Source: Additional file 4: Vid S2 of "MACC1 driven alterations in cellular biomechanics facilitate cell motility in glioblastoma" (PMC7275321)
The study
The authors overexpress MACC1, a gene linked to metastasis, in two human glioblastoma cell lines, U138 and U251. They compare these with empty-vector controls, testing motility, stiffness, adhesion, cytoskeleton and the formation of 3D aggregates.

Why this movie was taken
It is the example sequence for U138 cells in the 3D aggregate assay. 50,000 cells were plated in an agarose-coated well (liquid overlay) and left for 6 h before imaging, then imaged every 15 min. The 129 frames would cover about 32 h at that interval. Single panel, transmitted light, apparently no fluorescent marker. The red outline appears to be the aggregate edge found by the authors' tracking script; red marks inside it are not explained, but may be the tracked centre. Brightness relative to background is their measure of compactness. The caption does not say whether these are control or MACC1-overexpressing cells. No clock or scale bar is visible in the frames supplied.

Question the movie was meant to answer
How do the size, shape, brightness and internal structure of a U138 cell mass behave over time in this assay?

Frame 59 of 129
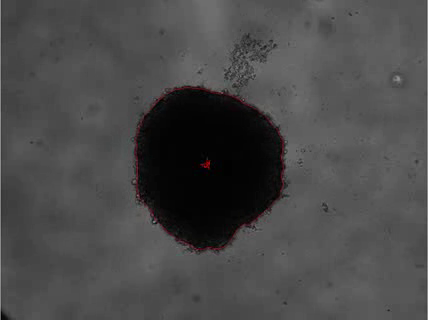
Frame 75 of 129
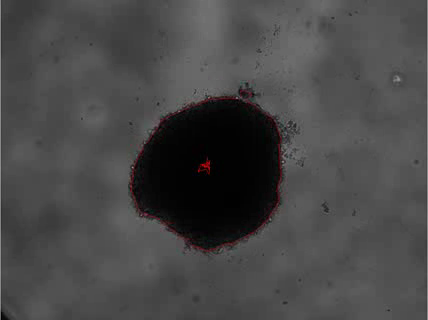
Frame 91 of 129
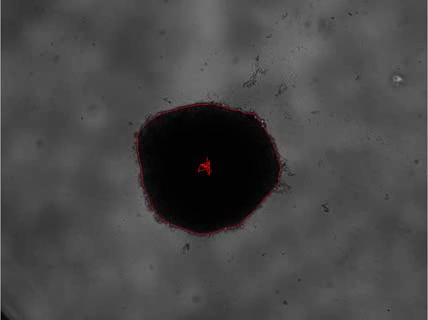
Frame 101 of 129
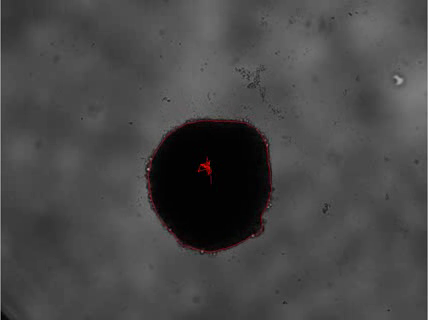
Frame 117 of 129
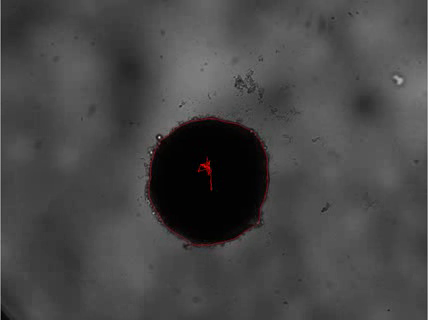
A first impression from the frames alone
Shrinkage speeds up just as the aggregate turns, rocks and tips. Seen: the outline shrinks ever more slowly until about frame 75, then loses diameter faster through about frame 101. The same window contains the large turns and the reversal. Shrinkage was also fastest in the early frames 1-16, when the mass was turning too, and slower in the quiet frames 27-59. Known: aggregates on non-adhesive substrates can pass through a disc stage before becoming spheres. Inference: either a flattened body tips toward its edge, so its projected area falls without compaction, or a late contraction episode itself unbalances and turns the mass. If tipping is the cause, a projected-area readout would report false compaction.

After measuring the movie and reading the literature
Cell clump stalls, then shrinks again while turning
In one of five wells filmed, a clump of brain tumour cells nearly stopped shrinking, then shrank three to four times faster for about six hours while it turned; it narrowed about equally in every direction, so simple tipping does not explain the loss, but what does is untested.

The tests that would settle the cause, height over time and contact with the agarose, cannot be run on these files, and the coincidence of turning with shrinkage did not beat chance in this single well (13.7% of circular shifts match it).

What is seen is clear. In one of five filmed wells, a U138 clump shrinks ever more slowly, almost stalls near frame 67, then shrinks three to four times faster until about frame 99. Five outlines agree, and still debris shows that the microscope did not drift. The clump turns about 79 degrees in frames 70-77, drifts back about 18, and turns 75 more in frames 92-97; rim texture confirms this apart from the outline.

Is the loss only a flat body tipping? A tipped disc keeps its longest width. Here the longest and shortest widths both fall to about 0.84 (frames 70-101), and every width measured with the turning clump falls to 0.85-0.90 (frames 77-101). Tilting the real outline in the computer leaves one width untouched. The lost area does not return, and no debris shower marks lost cells during the event. Rigid tipping is unlikely as the main cause. Against full certainty, frames 66-78 show uneven width changes and poorer outline matching, so some tilting or rolling there stays possible.

The likeliest reading is a real narrowing through rounding, compaction or both. That is inference: the view from below gives no height, and the centre is already black by about frame 70. The first reader's second option, a late contraction, survives; that it unbalances and turns the mass is untested. Its warning that projected area need not mean compaction also survives, but for rounding more than tipping.

Other wells weaken a link with turning. All four have a small late rise, 1.08-1.36 fold; it overlaps turning in the one U138 well, but comes without turning in three of three U251 wells. In that U138 well the largest turn occurs while area grows before bursting.

The paper plots smooth group means in Fig. 2 and Figs S2-S3 and does not mention turning or a stall. The nearest opened paper, PMC6361217, already splits spheroid formation by area-loss rate and reports disc-to-sphere change. What remains is one unusual well. Per-well curves from the authors' 145 U138 aggregates, with side views in new wells, would show whether it matters.

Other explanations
1. Rigid flattened body tips toward its edge as the main cause: about 0.05. Against: both extreme diameters fall equally, no rebound. A small tilt in frames 66-77 stays open.
2. Irregular body rolling through several orientations: about 0.07. For: poor outline matching at 75-78. Against: rim texture and outline turn together in the image plane; smooth loss without rebound.
3. Cell loss: about 0.05. Against: debris fraction is flat, 0.018 at frame 70, 0.017 at 78-82, 0.021 at 101; it rises to 0.032 only by frame 129, after the event. Debris leaving the field is not counted.
4. Artefact of focus, magnification or outline: about 0.03. Against: checks. The background does become mottled and a bright speck sharpens near frames 89-93.
5. Cause unresolved: about 0.05.
Separately, for why turning and shrinkage coincide (all untested): release from pinning or drag, about 0.25; contraction unbalancing the mass, about 0.2; chance or convection, about 0.55. For chance: circular-shift result, small late rises without turning in 3 of 3 U251 wells, and the largest turn in Vid S1 (about -136 deg, frames 79-85) happening while area rises before bursting. For a link: turning starts at about frames 67-72, near the rate minimum, and the Vid S1 bump (0.72 to 0.89 px/frame, frames 38-48) overlaps a bout of turning.

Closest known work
Nearest: PMC6361217 (opened passages). Same: projected-area shrinkage rate used to split spheroid formation into phases; HC11 and 4T1 aggregates discoidal at 24 h, spherical at 48 h. Differs: breast lines, averaged curves; no second speed-up or turning in the passages read. 
PMC11820107 (opened passages): side-view imaging of DU 145 aggregates, height rising as x-y size falls. Same: projected area falls through change of shape. Differs: no stall or turning in passages read. 
PMC13248798 (opened passages): growing cell-microgel aggregates rotate and translate, driven by cell traction. Same: rotation during assembly. Differs: culture surface, microgels, aggregation rather than area loss. 
PMC6023212 (opened passages): area and circularity in agarose microwells. PMC6308197 (opened): no matching terms. PMC7787963: abstract opening only. 
Left as new: one well with a near-complete stall followed by a 3-4 fold faster, near-isotropic narrowing, concurrent with large turns. My searches were limited, so absence from print is not established.

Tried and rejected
Turning as a frame-by-frame driver: raw rho 0.42 over frames 55-113 comes from a shared slow trend and vanishes after detrending (0.12, p=0.36); whole-movie rho is 0.05. Coincidence above chance: not shown (13.7% of circular shifts). Early and late fast shrinkage as one phenomenon: rejected on the same correlation. Volume from cell spacing: no clean spectral peak, so dropped. Brightness as thickness: at floor by about frame 70. Bright speck as a focus gauge: unmeasurable before about frame 89. My first draft counted small late rises in two U251 wells; re-measurement at three thresholds finds them in three of three.

